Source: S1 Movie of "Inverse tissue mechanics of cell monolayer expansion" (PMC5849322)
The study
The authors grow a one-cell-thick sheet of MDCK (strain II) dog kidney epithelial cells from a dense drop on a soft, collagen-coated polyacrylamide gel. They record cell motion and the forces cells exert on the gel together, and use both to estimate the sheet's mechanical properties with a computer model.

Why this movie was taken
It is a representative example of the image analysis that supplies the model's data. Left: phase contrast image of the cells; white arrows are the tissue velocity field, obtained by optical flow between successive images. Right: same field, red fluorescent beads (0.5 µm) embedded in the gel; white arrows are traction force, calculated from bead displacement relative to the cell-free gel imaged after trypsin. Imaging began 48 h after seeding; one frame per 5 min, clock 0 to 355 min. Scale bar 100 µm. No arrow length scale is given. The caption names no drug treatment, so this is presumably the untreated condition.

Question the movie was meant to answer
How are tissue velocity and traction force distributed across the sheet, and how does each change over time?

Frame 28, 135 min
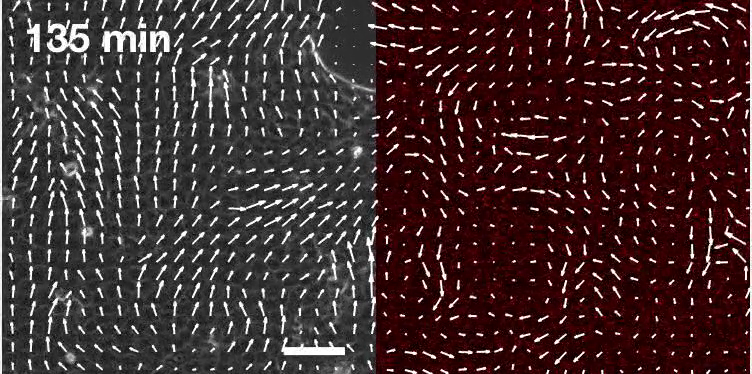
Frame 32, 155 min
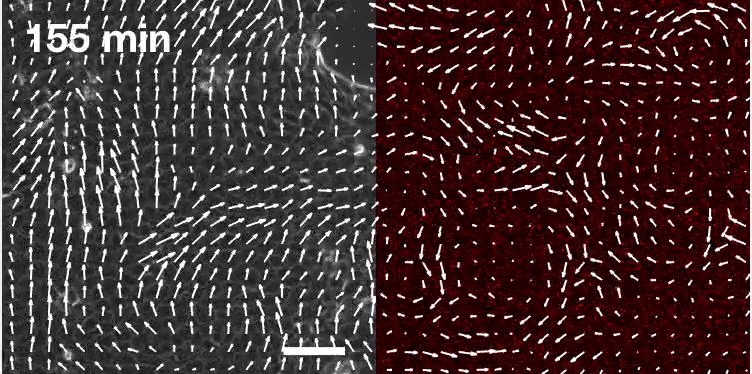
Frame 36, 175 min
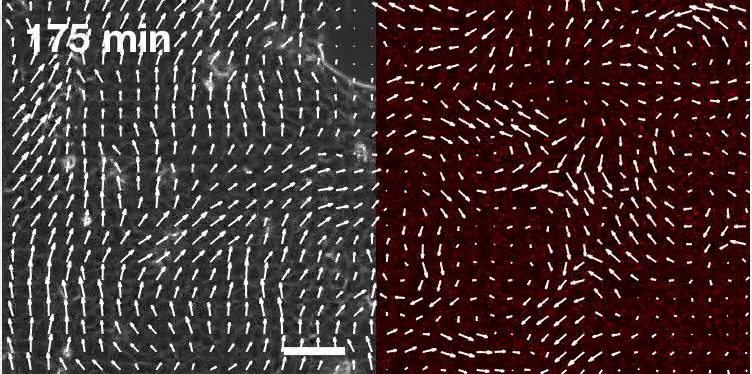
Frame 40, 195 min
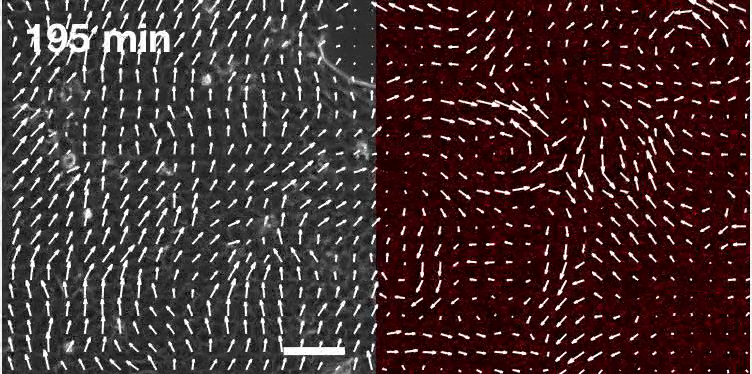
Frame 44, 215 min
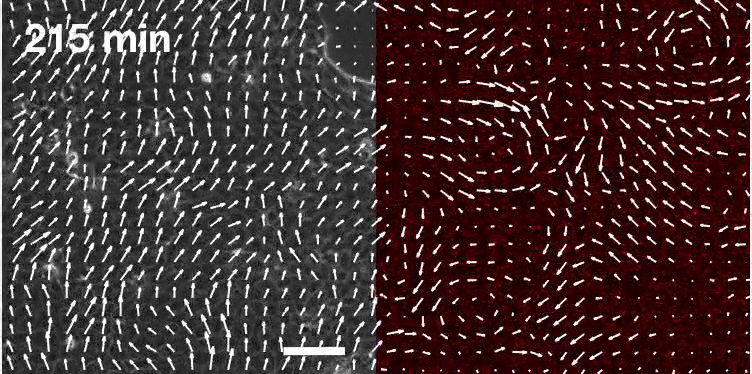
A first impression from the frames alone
A turn in cell heading appears to sweep rearward, against the direction of migration. Seen: until about 140 min these cells run straight ahead or lean away from the free-space side. From about 150 min the files farthest ahead turn toward the free-space side. By 170-180 min the turn reaches the round bodies, by 195 min it has passed them, and by about 215 min it includes tissue well behind them. By eye the boundary moves backward several times faster than the cells move forward, so cells carrying their own heading cannot explain it. Known: in MDCK sheets, stretch-coupled ERK activity waves travel opposite to migration and can align cells. Inference: this may be a mechanochemical or purely mechanical alignment wave. The notes describe streams merging, but not a moving front. Simpler alternatives are a new stream entering from outside the field, or temporal smoothing of the flow.

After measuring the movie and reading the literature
The turn spreads sideways, not backward
In one movie of a kidney-cell sheet, cells in a patch about 190 by 360 micrometres turned their direction of travel one file after another, and the turn passed sideways across the files at roughly 100 micrometres per hour instead of backward against migration as first thought.

The first reader saw cells on the deep side of an MDCK sheet turn toward the free-space side and thought the turn swept backward against migration. The decisive tests of cause, an ERK reporter and a second colony, cannot be made: there is one movie and one event.

The turn is genuine. Headings from the drawn arrows match motion I re-measured from the phase image with arrows masked, within 6-9 degrees at all 16 times, and onset ranks agree (rho 0.75). Locally the heading goes from about -11 to +49 degrees while speed stays near 21 um/h.

Its direction of spread is different from that reported. Timing every site by its own half-turn, so that unequal starting angles do not matter, 66 of 78 sites could be fitted. The turn came later toward the right in 10 of 10 rows, with a delay of 62 [49,75] min per 100 um, about 97 um/h, and no detectable rearward delay, 2 [-5,11]. The turn thus passed sideways from the left border across files of cells that were moving up the image. A backward sweep is visible in one place, the rear half of the leftmost column, but the front half of the same column turned in the opposite order. Some of my measures do give a rearward part in the deep strip, 31 [21,96] um/h beside 87 rightward, and threshold onsets at x<60 agree. Half-turn timing there gives 17 [-2,45] min per 100 um.

Predicting held-out blocks, a lateral delay lowered error from 10.2 to 9.1 degrees in the whole region, but gained nothing in the deep strip; a rearward delay made both worse. Against a travelling shape, a uniform rotation rate beat a rigidly translating pattern in 22 of 24 overlapping windows. I therefore put the lateral spread at about 75%, not higher.

The first reader was right that cells carrying their heading cannot explain it: tissue moved rightward at only 3-4 um/h. The ERK-wave reading is not supported. No clear change in stretch, shear, speed or traction magnitude precedes the turn, and elsewhere 42 of 93 windows moved against local motion, no consistent direction.

What is seen is a sideways-spreading turn. What is untested is why; entrainment by a stream from beyond the left border is my inference. The nearest opened work describes backward velocity waves in MDCK sheets, explained by leaders polarising followers (PMC5990758). The sideways direction is what is left as new. The source paper, all five figures and S1 Text do not treat heading dynamics.

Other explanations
1. Backward mechanochemical (ERK/stretch) wave, about 5%. For: rearward order in the rear half of the leftmost column; rearward component in checks. Against: front half of that column runs the other way; a rearward delay worsens held-out error in both regions; divergence -0.05 +/- 0.04 per h, shear, speed and traction magnitude show no clear change before the turn. Needed and impossible here: ERK reporter, MEK/EGFR inhibition.
2. Nearly synchronous rotation of a correlated patch, with apparent order from noise or unequal starting angle, about 15%. For: uniform rotation; no held-out gain in the deep strip. Against: timing normalised to each site's own start and end still gives 10 of 10 rows.
3. Cells carrying their heading in from outside (advection alone), about 3%. Against: tissue moves rightward far slower than the front.
4. Display or smoothing artefact, about 2%. Against: masked re-measurement agrees; Methods mention only 10-min down-sampling. Spatial regularisation and my windows may still blur the front.

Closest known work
Nearest opened: PMC5990758 (passages): velocity waves in MDCK sheets running backward from the front, attributed to a leading cell pulling and polarising its follower; notes about 200 um velocity correlation. Same: a change in motion passed between neighbours in MDCK. Differs: speed waves along the migration axis, whereas here heading changes at constant speed and passes across the files.
PMC4109844 (passages): backward waves of coordination and, after HGF, directionality, following stretch by about 1 h. Differs: direction of travel and no stretch seen here.
PMC7235313 (passages): modelled polarisation wave from the edge, coexisting with swirls.
PMC7075903 (passages): swirl-like correlations over ten or more cells from persistent motility plus elasticity.
PMC7892579 (passages): MDCK ERK waves opposite to migration.
PMC8548211, PMC7314837, PMC4686989: search results only.
Two searches aimed at transverse or rotating velocity waves gave no match for a lateral heading front; that is a limited open-access title/abstract search. Left as new: only the sideways direction, in one event.

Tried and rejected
Corrected since my first draft: I had said the front was not sharp and that uniform rotation explained it equally well. Timing each site by its own half-turn showed that delays across the region exceed the duration of a turn, so I now hold the lateral order as real and report the uniform-rotation result as evidence against.
I also said the round bodies gave no order. That depends on the criterion: steady heading above 20 deg is reached near 180 min by the upper body (x~68) and near 240 min by the lower (x~87), which is rearward AND rightward order, so two bodies cannot separate the two; small rightward drift begins at 150 min in the lower and after 150 min in the upper.
First arrow digitisation over-ran chained arrows, replaced in a check. The synthetic control recovered fast patterns (0,120) and (100,30) well but slow advection (0,-20) poorly (-14,-5; R2 0.24), so windowed pattern velocities near cell speed are unreliable.
Half-turn fits failed at 12 of 78 sites, several near the lower edge of the region at x=41-77.

